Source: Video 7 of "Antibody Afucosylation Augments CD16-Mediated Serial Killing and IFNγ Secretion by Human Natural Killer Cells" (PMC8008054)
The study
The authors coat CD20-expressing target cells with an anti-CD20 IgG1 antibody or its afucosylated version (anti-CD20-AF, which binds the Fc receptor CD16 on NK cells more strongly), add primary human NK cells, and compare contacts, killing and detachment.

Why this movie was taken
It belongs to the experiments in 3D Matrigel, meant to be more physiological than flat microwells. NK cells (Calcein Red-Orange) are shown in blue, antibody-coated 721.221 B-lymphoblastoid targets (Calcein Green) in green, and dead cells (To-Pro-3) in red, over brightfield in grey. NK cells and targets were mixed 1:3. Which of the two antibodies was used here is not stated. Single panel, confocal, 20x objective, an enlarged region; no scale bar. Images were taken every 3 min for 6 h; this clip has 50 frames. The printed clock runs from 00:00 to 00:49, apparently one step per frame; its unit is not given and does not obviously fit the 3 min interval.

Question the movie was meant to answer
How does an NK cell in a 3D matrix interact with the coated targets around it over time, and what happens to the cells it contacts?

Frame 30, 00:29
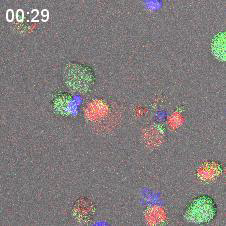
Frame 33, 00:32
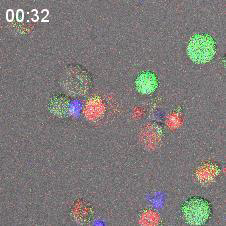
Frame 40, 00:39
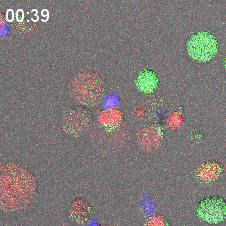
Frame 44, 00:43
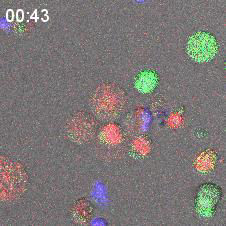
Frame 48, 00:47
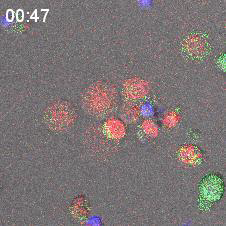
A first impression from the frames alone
The corpse appears to roll against the NK cell that crawls round it, then stops turning once released. Seen: the corpse keeps an off-centre patch of calcein that works as an orientation mark. Between about frames 27 and 43 the patch moves most of the way round the corpse, while the NK cell passes round the outside in roughly the opposite sense. After the NK cell leaves (frames 43-44) the patch stays on nearly the same side to frame 50. Inference: the NK cell pulls tangentially on the corpse surface, so counter-rotation reads out its traction and shows that the corpse can still pivot in its matrix pocket. This would mean the late attachment is mechanically active, not just a passive leftover bond. Calcein redistributing inside the corpse, or rotation out of the plane, could look similar.

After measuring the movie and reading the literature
A dead cell turns while a killer crawls it
In one case out of five followed, a dead cell turned by about three-quarters of a circle in the gel while a killer cell crawled around it, and it stopped turning once the killer cell let go; that the killer cell drives the turn is likely but untested.

An NK cell that has killed a target does not always leave at once. Here one crawls around its first victim, and a green patch on the corpse travels around it meanwhile. That is in the pixels, but in one corpse only.

With the NK cell masked out, the patch turns clockwise by about 280 degrees between frames 27 and 43, and 267 after frame 33. The turning pauses while the NK sits on the neighbouring target, runs when it sweeps round the corpse, pauses while it is touching but parked, resumes, and ends on release (net -3 degrees, frames 44-50). Two steps of about 40 degrees off contact are exceptions. A test that keeps the order of frames gives p=0.04 for contact and 0.08 for contact with movement. Simpler tests looked stronger but ignore dependence between frames.

Is the corpse turning, or only its dye? A red bubble, a second mark in another dye, nets -198 degrees against -161 for the patch up to frame 38. Step by step the agreement is weak, and after frame 38 the marks part. Tumbling out of the plane probably adds in.

Counter-rotation is not established. Seven of nine moving steps are opposite to the NK, but the patch goes clockwise in all nine, and when the NK reverses in 40-42 the two go the same way.

Other corpses: one of five contacted tracks, this one, turned by 90 degrees in ten frames, and none of 239 windows on 13 tracks without a nearby NK did. At track level contacted corpses did not turn significantly more (3 versus 7 tracks, p=0.09). Videos 6, 8 and 9 hold no second clear spin.

The best explanation is that the clinging NK pulls on the corpse while crawling. The force is inferred. It gains some support from a second corpse in this movie that appears to be towed behind an elongated NK (frames 39-44). Passive carrying by the rearranging cluster is the main rival.

The source paper does not mention it in the passages read, its Video 7 legend or Figure 3. The nearest precedent, PMC3945532, reports motile scanning of targets and occasional dragging of targets in the attachment phase. What is left as new is turning in place in a gel, n=1. Surface beads on targets, a z-stack, and an NK actomyosin inhibitor or CD16 blockade would decide the cause.

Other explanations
1. Passive carrying by swelling or rearranging neighbours and the NK body (22%). For: 38 px displacement at frames 24-26 and some turning before 30. Against: the corpse centre moves only a few px in 33-38 while the patch turns most.
2. Tumbling out of plane or focus change as the main cause (12%); probably contributes after 38. For: the two marks part. Against: steady progression and pauses.
3. Calcein redistribution in a still corpse (5%). For: weak step correlation between marks. Against: similar net turn of the bubble to 38; two NK-free corpses in Video 8 hold their patch for 60 frames (net 11 and -17 deg).
4. NK colour leakage (1%): masking the NK leaves the turn.
Whole-field rotation is rejected: other corpses in the field do not turn with it (net -5 and 3 deg).

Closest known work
Nearest: PMC3945532 (opened). It reports motile scanning of the target surface by activated NK cells, and that NK cells were occasionally seen to drag targets during the attachment phase (data not shown). Same: late attachment is mechanically active; towing of our second corpse is the same thing. Left as new: turning of a corpse in place, in a 3D gel, seen with an off-centre dye mark, in one corpse.
PMC6122987 (opened at keywords): CD16 shedding and detachment; an NK stays on a dead target with TAPI-0; no rotation in the passages returned.
PMC1828617 (opened at keywords) and PMC6650390 (opened at keywords): serial killing, and NK cells in collagen; no rotation found.
PMC9184626 (not opened; abstract): integrin mechanotransduction at the lytic synapse.

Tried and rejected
- Gear-like sense relation: rho -0.4, p=0.29; same sense in 40-42.
- Rigid body to the end: marks part after 38.
- Contact versus free at track level: p=0.09.
- The first tracker gave unwrapped whole-track nets above 90 deg in several other tracks: main 1 (297) and 5 (-211); Video 6 tracks 5 (120) and 11 (-108); Video 8 track 6 (-140); Video 9 tracks 0 (-274) and 8 (213). Most have few valid frames or little NK contact by that measure. The masked estimator, comparing first and last three angles, leaves none, but slow turning without contact is not excluded for them.
- A second NK and its corpse in this movie: patch too weak or too near the frame edge, corpse lost at 35 and after 42; no rotation claim.
- Video 9 lower corpse: angles too noisy; by eye its bubble swings with the NK, not clearly opposite.
- The first contact measure missed contacts and was replaced by distance to an NK mask.

